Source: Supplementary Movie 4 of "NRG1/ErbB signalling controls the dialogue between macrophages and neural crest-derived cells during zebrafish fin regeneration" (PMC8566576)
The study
The authors cut the caudal fin fold of zebrafish larvae 3 days after fertilisation and study how neural crest-derived cells and macrophages behave while it regenerates.

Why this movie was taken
It is the knockdown half of a pair; Movie 3 is the control-morpholino larva. This larva was injected at the one-cell stage with a morpholino against foxd3, a tool meant to reduce foxd3+ neural crest-derived cells. Green is foxd3:eGFP (foxd3+ cells); red is mpeg1:mCherry (macrophages). The main text cites a line that also carries tnfa:eGFP, so it is unsure whether some green could report tnfa. Single panel, live confocal maximum projections, 40x objective, 512 x 512 pixels. The clock at top left is time after amputation, apparently hours:minutes, from 01:10 to 02:35 over 18 frames, so about 5 min per frame, although the legend says every 15 min. Scale bar 50 µm. The orientation of the fin is not stated.

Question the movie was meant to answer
In a foxd3-morphant larva, where are the red and green cells after amputation, and how do they move or change over time?

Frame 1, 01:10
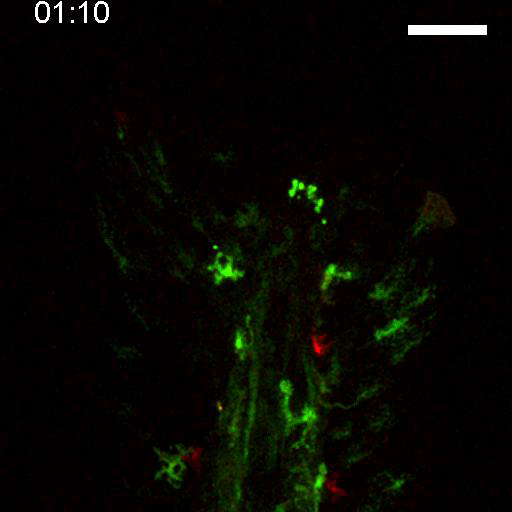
The larval caudal fin fold is two thin epidermal sheets around collagen fibres, mesenchymal cells, nerves and pigment cells. Pigment cells and glia are neural crest derivatives, but the origin of fin mesenchyme is disputed: one lineage study found it purely mesodermal (cited in PMC4471895), another found crest-derived cells around the notochord tip and later in the fin rays (PMC3498280). In other work, macrophages reach a cut fin rapidly and signal, partly through TNFα, to the cells that rebuild it (PMC5596562). Foxd3 helps specify and maintain neural crest, so this knockdown probes how fin cells and macrophages behave when that lineage is impaired.

Seventy minutes after the cut, this morphant still holds many eGFP-positive cells. Strands run along the body axis, and slender, oblique, mesenchyme-like cells flank them in the fold. Faint tissue background ends in a nearly straight line beyond the strands, which is probably the cut edge. The reporter reads promoter activity rather than Foxd3 protein, so its persistence does not show that knockdown failed. The clearest macrophages lack eGFP, so they give no sign of a tnfa reporter.

Macrophages are few, and none is clearly seen at the middle of the cut edge: one compact, short-armed cell lies beside the axis, and two more touch or overlie eGFP-positive cells further back. A dim mCherry patch at one corner of the edge may be another, out of focus. Dim, mixed signal in a broad cell near the other corner could be autofluorescence. Roughly 35 µm inside the edge, an arc of bright round bodies about 28 µm long is probably cell fragments or vesicles, with one small body set apart at its trunkward end. A nearby branched cell surrounds a round, unlabelled space, perhaps a vacuole or nucleus. Movement cannot yet be judged.

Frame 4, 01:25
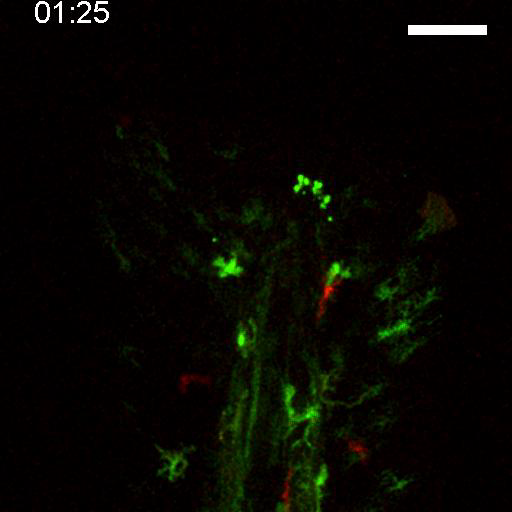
Macrophages in this morphant are actively migrating, mostly toward the cut edge, as expected if they follow wound attractants such as chemokines. Hydrogen peroxide is a less likely guide, because blocking wound ROS in other larvae weakened macrophage activation but not recruitment (PMC8032883). The one beside the axis advances steadily, about 2 µm/min, stretching out with a trailing tail until it meets or overlaps the bent eGFP-positive cell ahead. The two behind leave the eGFP-positive cells they had touched, so those contacts were brief, or only overlaps in projection. One runs forward quickly, then slows and spreads sideways; the other moves forward and outward into the fold. A fourth enters along the axis. Knockdown has therefore not abolished macrophage motility, though whether it alters speed or recruitment needs the control.

The eGFP-positive cells hold their positions. Only the branched cell near the tip remodels clearly: its round space shrinks and closes, which makes my nucleus suggestion unlikely and favours a vacuole or a loop of processes. The arc of round bodies keeps its arrangement, consistent with passive fragments.

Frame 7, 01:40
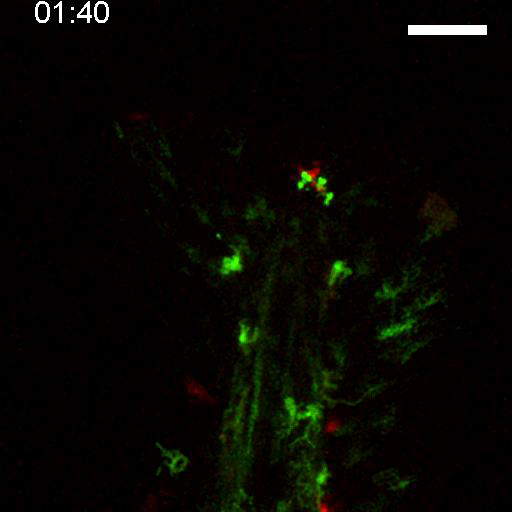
The leading macrophage has probably engulfed a piece of debris. It passes the bent eGFP-positive cell without stopping, covers about 75 µm in 15 min (roughly 5 µm/min, over twice its earlier pace), and reaches the arc of round bodies. The small detached body at the arc's trunkward end keeps its place through 01:30. By 01:35 it is gone from there, and an eGFP spot of similar size lies within the macrophage about 5 µm closer to the arc, while the neighbouring bodies stay fixed. That displacement is what pick-up would produce, although projection cannot prove enclosure. At 01:40 the macrophage spreads arms among the larger bodies, and its cargo can no longer be told apart from them.

Other macrophages follow no common course, which weakens my picture of general migration toward the tip: one reshapes nearly in place, one turns inward and rounds up beside an eGFP-positive cell at the axis, and the axial one withdraws or leaves view. At the trunk end, a bright macrophage enters beside the axial strand at 01:40 and a dimmer one appears in the fold near the ring-shaped eGFP-positive cell, so macrophages are still arriving from the trunk.

The eGFP-positive cells remain stationary but remodel. The branched cell near the tip briefly extends a curved process, then compacts, favouring looping processes over a vacuole.

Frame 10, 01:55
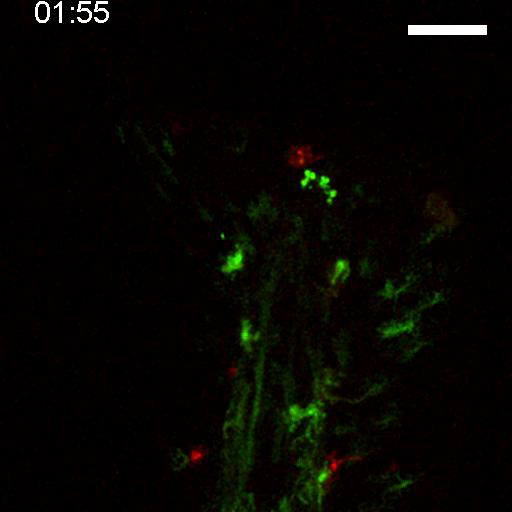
The leading macrophage moves past the arc toward the cut edge and pauses about 20 µm short of it, without clearing the arc. Its net pace falls to about 1 µm/min and it rounds up, while the three main clusters remain. Its interior is speckled, and by 01:50 to 01:55 faint eGFP spots lie among the bright mCherry ones, whereas two other macrophages in clear view at 01:55 show almost none. It may therefore be carrying the body it picked up, now dimmed or deeper in the cell, although the spots are weak.

Behind it, macrophages keep surveying locally. One moves inward to the axial strands, then pauses and shrinks from view, perhaps by going deeper. The rounded cell at the axis briefly touches a branched eGFP-positive cell, then is lost. The bright one that had entered comes forward along the axis, passes an eGFP-positive cell and extends a long arm outward.

The macrophage near the ring-shaped eGFP-positive cell in the fold reaches its side as the ring dims and shrinks. That cell had already begun losing its outer process before the macrophage arrived, so contact probably did not start the retraction. Other eGFP-positive cells on that side of the fin dim as well, so a focus shift explains at least part of the loss. Elsewhere eGFP-positive cells stay put.

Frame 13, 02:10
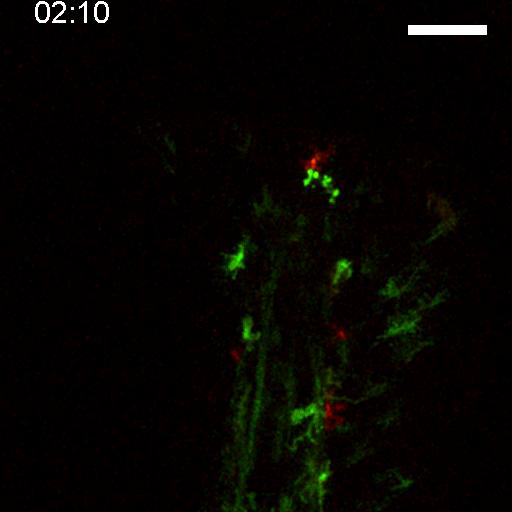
The leading macrophage re-engages the arc of round bodies while carrying an eGFP-bright inclusion. It stays within about 10 µm of the arc, then stretches back against its nearest cluster. From 02:00 a small eGFP spot lies in its body, and from 02:05 this sits at or near its brightest mCherry point; macrophages of similar brightness lack such a spot unless they overlie eGFP-positive cells. That supports a phagosome holding engulfed material, with autofluorescent contents as an alternative. All three clusters persist, so uptake, if real, is limited to small pieces.

Elsewhere macrophages keep patrolling. The axial macrophage moves tipward at about 2 µm/min, first elongating, then bunching into short arms against the branched eGFP-positive cell. That cell was already compacting and reshaping its thin processes, so contact probably did not start the change. Another macrophage appears ahead of it and moves on tipward; it may have risen from deeper tissue. The one that had shrunk beside the strands also advances about 10 µm, so it had paused rather than left.

The ring-shaped cell fades out as its neighbouring macrophage moves off at up to 4 µm/min; that macrophage then vanishes too. No eGFP cargo is visible in it, and eGFP-positive cells all along that side of the fin keep dimming, so focal drift or cell loss is at least as plausible as engulfment.

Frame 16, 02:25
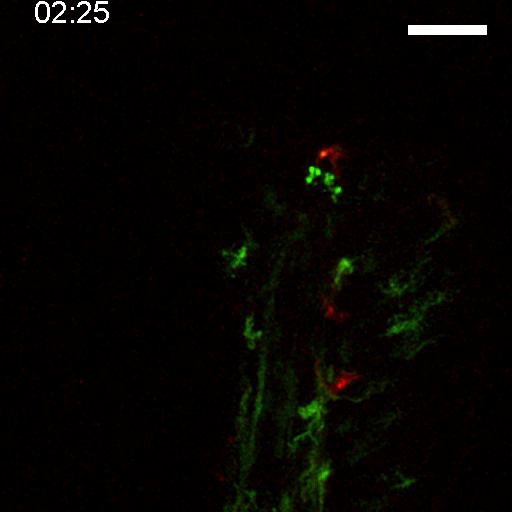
Macrophages are sampling one eGFP-positive cell after another without lasting attachment. The axial macrophage leaves the branched eGFP-positive cell, moving first tipward and then outward at about 2 µm/min, before halting and stretching an arm into the fold. The branched cell persists and keeps reshaping its processes after the macrophage has left, which supports my view that this remodelling does not depend on contact. The macrophage ahead spreads almost in place, then advances about 10 µm in the last 5 min and reaches toward the tail of the bent cell.

At the arc of round bodies, the leading macrophage shifts along its tipward side and curves an arm down beside the clusters. Its eGFP-bright inclusion becomes clearer and moves with the cell body, away from the nearest cluster, as internal cargo would. All three clusters remain, so it continues to probe the arc without clearing it.

The macrophage beside the other axial strand nears a small eGFP-positive cell, then fades from view, probably by changing depth. Another small macrophage shows briefly further back on that side at 02:20. The stationary eGFP-positive cell nearer the tip spreads into thinner branches with no macrophage visible beside it, consistent with intrinsic protrusive activity, although it is also dimming.

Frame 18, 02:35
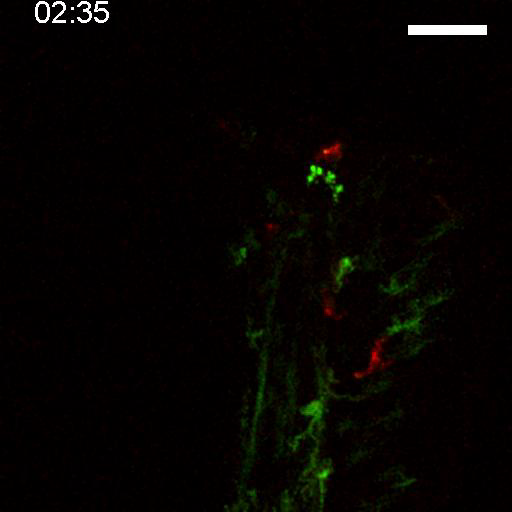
The axial macrophage leaves the strands and crawls into the fold, so its outward arm was the start of a move rather than a halt. It first elongates with its rear still at the axis, then releases that tail and travels about 25 µm in 10 min (2.5 µm/min). Its front ends against or just short of an oblique eGFP-positive, mesenchyme-like cell, which keeps its place and form.

The other macrophages probe locally. The one behind the bent cell contracts, then reaches toward its tail again without advancing. The leading one withdraws its arm and compacts with its eGFP-bright inclusion still inside, leaving all three clusters uncleared. It remains about 15 µm short of the cut edge, where no other macrophage is clearly visible. A small mCherry spot appears beside the axial strand, possibly a macrophage rising into focus.

The two eGFP-positive cells on that side dim and shrink together with the nearby strand, which loses about 30% of its signal in 10 min while the opposite strand loses under 10%. Such one-sided loss points to focal drift or tilt, so this retraction may be only apparent. At 02:35, this morphant retains eGFP-positive cells and motile macrophages that make mostly transient contacts; only the control can show whether knockdown altered either.

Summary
The larval fin fold is a thin sheet in which macrophages crawl among largely stationary stromal and neural crest-derived cells, sampling debris and signalling to the tissue that rebuilds the fin. In this morphant, foxd3:eGFP-positive strands, branched cells and oblique mesenchyme-like cells are present from 01:10, with only a few mpeg1:mCherry macrophages and none clearly visible at the middle of the cut edge. By 01:25 several macrophages are moving tipward. One then speeds up to roughly 5 µm/min and, by 01:35, reaches an arc of round eGFP-bright bodies about 35 µm inside the edge. There it appears to pick up a small detached body. It stays beside the arc until 02:35, pulling back and re-extending arms, and from about 02:00 carries an eGFP-bright inclusion, yet the three main clusters survive. Other macrophages patrol the axis and fold, touching or overlapping eGFP-positive cells briefly. One leaves the axis after 02:25 and ends close to an oblique eGFP-positive cell. The eGFP-positive cells do not migrate detectably, but several branched ones reshape their processes. The eGFP signal falls progressively after 01:25, far more on one side of the fin than the other, so focal drift or tilt, with some bleaching, accounts for much of the fading.

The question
The movie answers most of this. The eGFP-positive cells lie along the axis and in the flanking fold, and they hold position while some remodel (01:10, 01:40, 02:25). Macrophages remain sparse: one travels to the arc and stays there, ending about 15 µm from the cut edge, while others move locally along the axis or into the fold (01:55, 02:25, 02:35). No lasting macrophage attachment to an intact eGFP-positive cell is seen.

Movie 3, the control-morphant larva, looks different at the same times. Four or five macrophages lie within about 50 µm of its cut edge at 01:10 and six or more by 02:35, spread along the edge among a row of eGFP-positive cells. This morphant has one clear macrophage there, plus at most a dim patch at one corner, and no comparable eGFP-positive row. The pair therefore fits fewer eGFP-positive cells and weaker macrophage recruitment at the edge after knockdown, without loss of macrophage motility. It is one larva of each kind, with different display settings and focus, so cause and size of effect need the population counts. Knockdown strength also remains unresolved. A tnfa:eGFP contribution is unlikely: the movie's legend lists only foxd3:eGFP and mpeg1:mCherry, and macrophages clear of eGFP-positive material show almost no eGFP.

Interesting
First, the arc persists despite about an hour of macrophage attention, although the detached body at its end moves into the macrophage at 01:35 and an eGFP-bright inclusion later travels with that cell. The macrophage may be able to swallow small pieces but not the larger clusters, or the clusters may be a blebbing cell not yet marked for uptake, or autofluorescent pigment material. The persistence is clear and uptake likely, but continuity between the body and the later inclusion is not proved, because it is lost among the clusters at 01:40. Annexin V labelling, a phagosome acidification reporter, optical sections and imaging of non-transgenic siblings would separate these.

Second, branched eGFP-positive cells remodel without visible macrophage contact, notably the cell nearer the tip (01:10, 01:40, 02:25). This could be intrinsic activity of pigment or glial-lineage cells, or a wound response. I am moderately sure for the early changes and less so as the dimming grows. Macrophage depletion, uncut larvae and lineage markers would test it.

Third, macrophages move in this morphant yet do not gather at the edge as they do in Movie 3. Edge-lining eGFP-positive cells may attract or hold macrophages, or the morphant may have fewer macrophages, a developmental delay or an off-target effect. The one cell that travels fast and then lingers at the arc might be following a local debris cue. The difference between the two larvae is clear, the explanation tentative. Total macrophage counts before cutting, a foxd3 mutant, and ablation of eGFP-positive cells at the edge would help decide.

